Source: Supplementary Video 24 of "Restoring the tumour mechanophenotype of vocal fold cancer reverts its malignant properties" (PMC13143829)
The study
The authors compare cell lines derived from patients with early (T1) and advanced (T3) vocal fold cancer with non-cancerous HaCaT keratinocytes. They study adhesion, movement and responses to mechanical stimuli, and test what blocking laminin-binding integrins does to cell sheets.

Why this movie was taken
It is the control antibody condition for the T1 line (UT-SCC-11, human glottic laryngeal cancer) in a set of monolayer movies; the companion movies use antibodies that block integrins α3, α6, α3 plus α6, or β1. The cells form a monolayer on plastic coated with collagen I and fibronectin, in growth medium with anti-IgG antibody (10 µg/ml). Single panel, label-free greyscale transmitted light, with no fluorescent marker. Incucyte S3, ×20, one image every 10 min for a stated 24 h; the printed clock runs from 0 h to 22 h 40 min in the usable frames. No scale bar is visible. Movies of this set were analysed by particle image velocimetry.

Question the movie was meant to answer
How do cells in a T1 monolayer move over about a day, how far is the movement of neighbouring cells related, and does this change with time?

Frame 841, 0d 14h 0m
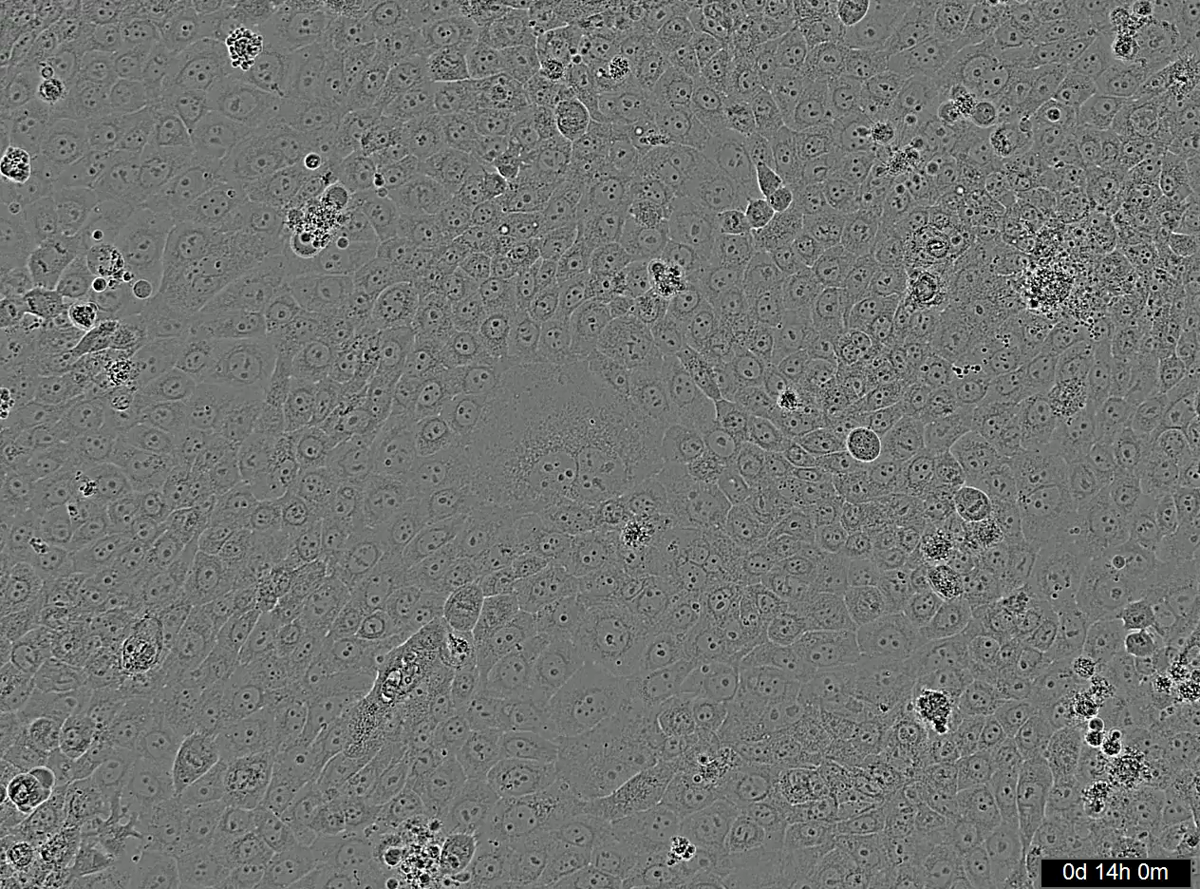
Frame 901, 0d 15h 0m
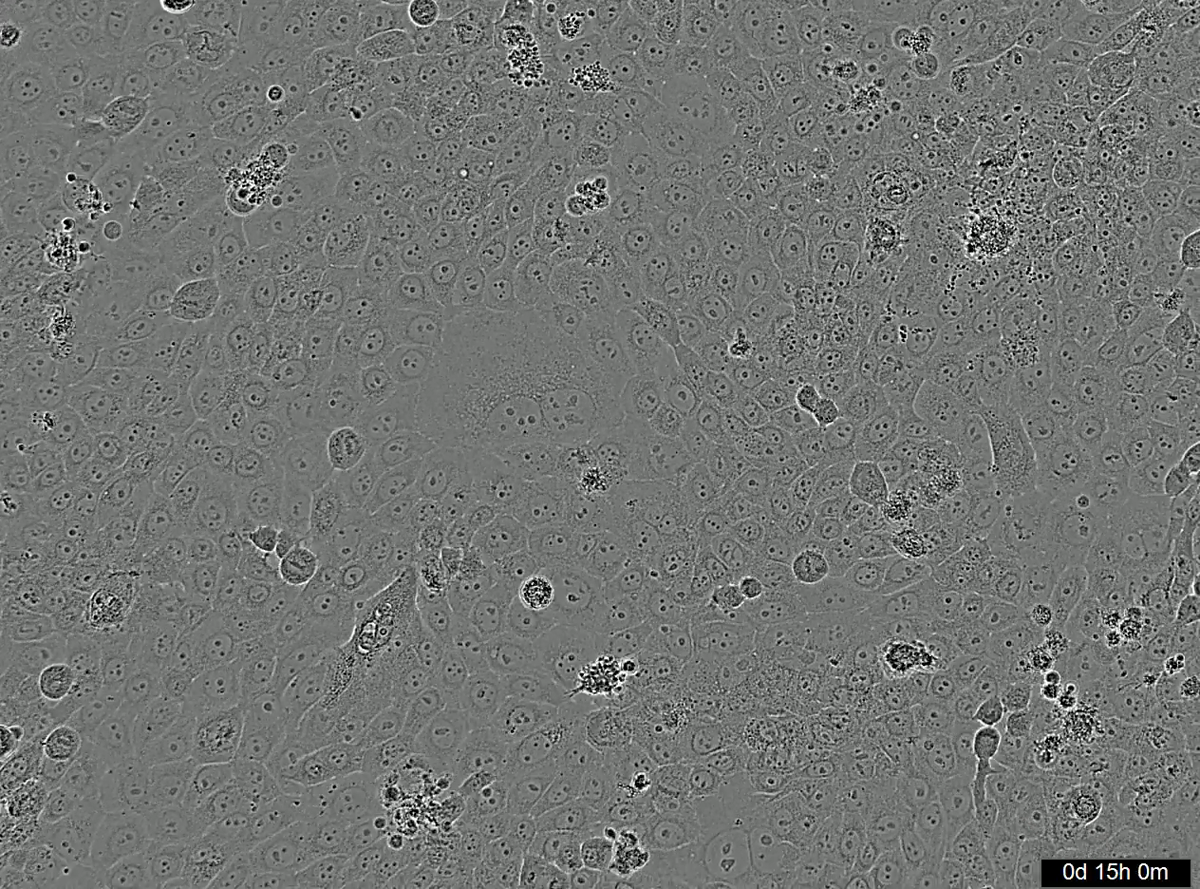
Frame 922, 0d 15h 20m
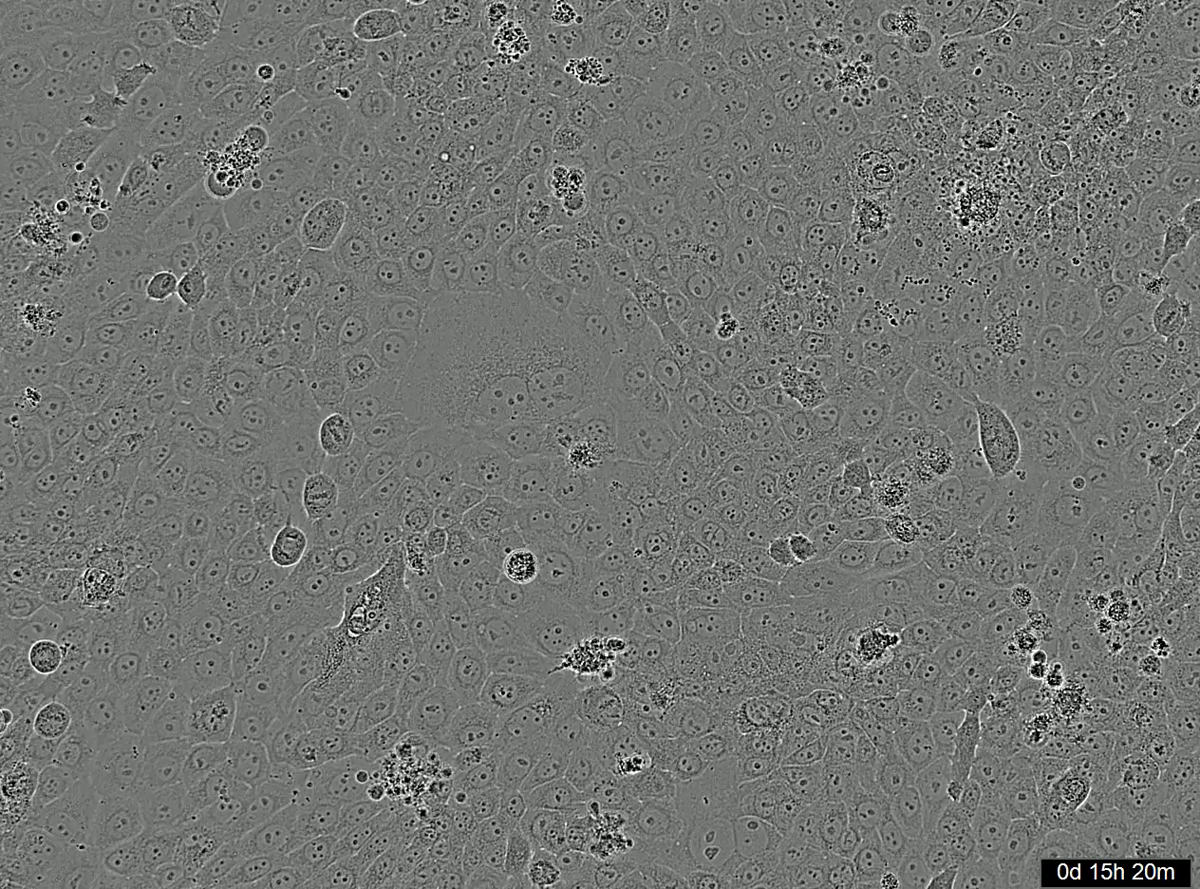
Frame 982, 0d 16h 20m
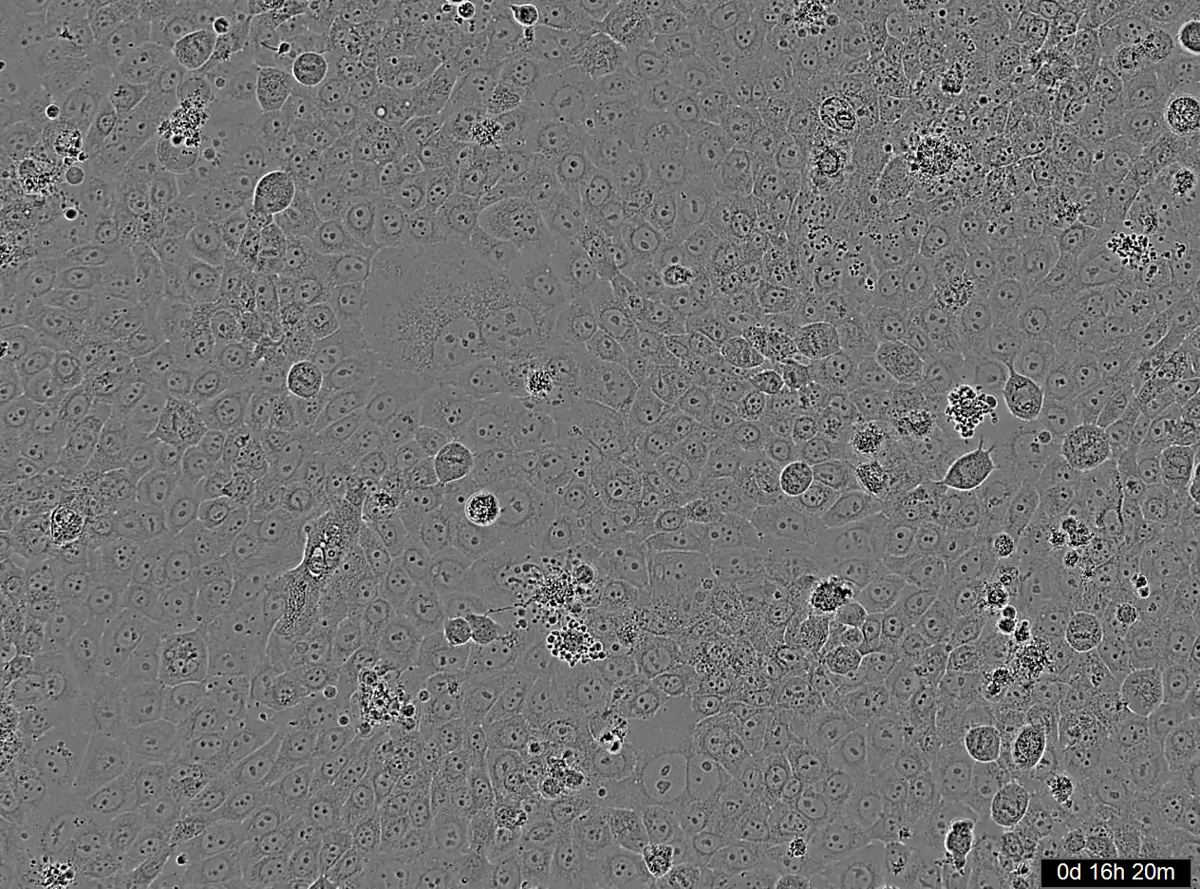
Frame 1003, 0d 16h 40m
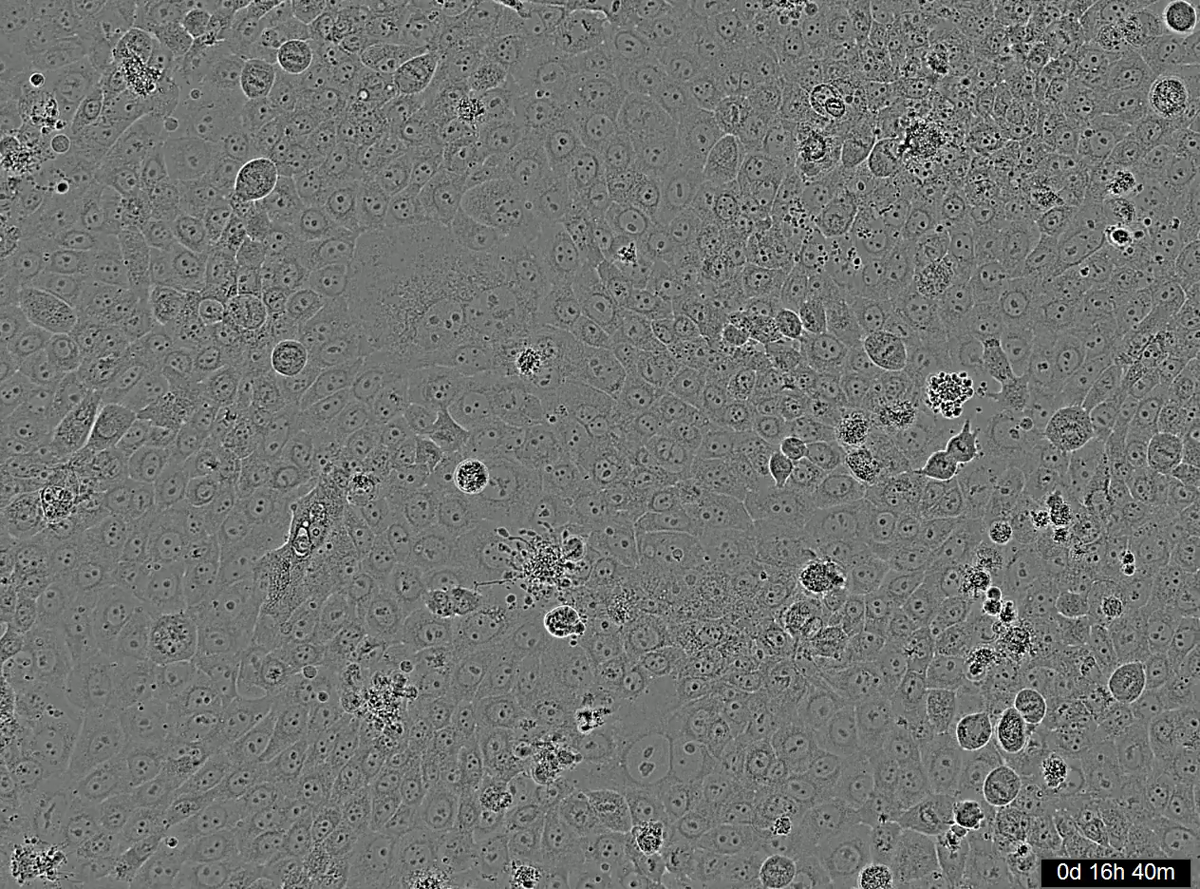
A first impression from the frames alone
Dead and dividing cells line up in a long, persistent column within the sheet. Seen: from about 14 h, vesicle clusters and compact remains form a string at the lower right. By 19-22 h they make a roughly upright column across much of the field, and several rounded or dividing cells lie along it, including the column of daughters near 19h 50m. Random death would scatter remains. Headings also differ between the lower right and the rest of the sheet. Inference: the column may mark a convergence or shear seam that gathers loose material, or a line of compression where cells die and divide more often. The notes describe the remains singly, not this shared alignment.

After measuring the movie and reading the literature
Column of dead cells: mostly chance, carried in
In one movie, a short string of dead-cell remains drifts into view already lined up and stays together as the whole sheet moves; the longer column seen later is little more aligned than chance, although the sheet under it does become compressed after the string is already there.

Two tests the claim needs came out weak or were not possible: the column is little better than chance, and death onsets could not be scored automatically.

What is there. One short string of six to eight remains enters from the bottom edge between 11h20 and 13h20, already in order, and travels up and left with the sheet for hours. One side cluster moves towards its top between 16 and 18 h. Below it six or seven cells round up or divide between 16h20 and 17h50 and leave a dense granular patch. Two more divisions beside it give the stack of daughters near 19h50. Together these look like one long column.

Is it more aligned than chance? A scan for the best-filled strip beat random placement at 3 of 9 times, and did not clearly beat shuffled tiles of the real pattern at any. A local test did choose the reported column, with p 0.07 to 0.50. Implanted lines of 12 points were always found, lines of 8 in 9 of 20 trials, so a short string can be missed.

Does the flow explain it? Up to 18h10 the sheet under the string was no more compressed than randomly placed strips. At 20h and 20h50 only 4% and 2.4% of random strips were as compressed. This is two of eight overlapping times, uncorrected. Compression therefore came after the string in view; it may have tightened it. What happened before it entered is unknown.

Do remains mark compression in general? Detected objects lie in sheet compressed by an extra 1 to 4% in all five movies measured. That includes HaCaT, where the detector mostly marks cell borders, so the link may only reflect crowded texture. It says nothing firm about cause of death.

Do cells divide more along it? At 16h50 about 6-7 of 16 rounded or dividing cells lay in the lower-right eighth (binomial p 0.011 or 0.002), counted by eye in one frame in a box chosen afterwards. Suggestive only.

The simplest account, partly inferred, is that remains from neighbouring deaths keep their order because this sheet moves like a solid. The paper reports that motion and near-uniform headings for T1, but not the remains. Crowding-driven cell loss, including at a convergence zone, is already known. What would be new is a seam tightening remains in a flocking carcinoma sheet, and one string in one movie cannot establish it.

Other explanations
1) Convergence seam tightens or lengthens an existing string, about 20%: late compression is unusual for a strip (p 0.04 and 0.024 at two of eight times, uncorrected) and one side cluster closes in. Against: the string existed first, and PIV with 128-px windows gave no approach of that cluster from 16h to 18h10 (gap about 51-53 px throughout). 
2) Compression causes death there, about 8%: remains lie in slightly compressed sheet in the three T1 movies (0.029, 0.021, 0.036) and also T3 (0.021) and HaCaT (0.012). Against: the excess is 1-4%, many single times show z near or below 0, and the HaCaT result comes from a detector marking borders, so crowded texture alone may produce it. Onset of death was not scored, and this is the test the claim needs. 
3) Real local burst of division, about half likely as a local event, but unlinked to a seam: 6-7 of about 16 rounded/dividing cells at 16h50 in about 13% of the field, one frame, by eye; binomial p 0.011 for 6 and 0.002 for 7, but the box was chosen after seeing it. Related or synchronised cells would also explain it. 
4) Repeated frames, splice or plate mark, under 5%: the string moves with the sheet and its pieces can be followed.

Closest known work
PMC8860846 (opened, passages): nearest. Review: compression and crowding promote extrusion, including at an endothelial convergence zone. Same: cell loss where tissue is compressed. Left as new: only the tightening of existing remains in a flocking carcinoma sheet, one example. PMC10112887 (opened, passages): simulated layers, extrusion located at orientational defects and stress concentrations, citing experiments that agree; no line of remains and no flocking carcinoma sheet. PMC13143829 (source, opened): solid-like flocking would explain persistence; remains not mentioned. PMC11378474 (not opened, search abstract only): review of overcrowding from collective migration. A search on remains gathered by flow returned nothing relevant.

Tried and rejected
Low-threshold debris detector marked nucleoli, dropped. Ring detector for rounded cells marked many nuclei, dropped; mitoses judged by eye. Two runs timed out. A simulated clustered null was too clustered to inform; tile shuffling used instead. Two-hour divergence maps suggested convergence at lower right from 16 h, but accumulated strain under the string was not compressive until after 18h10. Negative control of debris versus compression in HaCaT failed because the detector marks borders. The detector also marks some dividing cells and misses some remains in T1. Not run: onset-of-death scoring, full mitosis count, alignment scan in other movies.

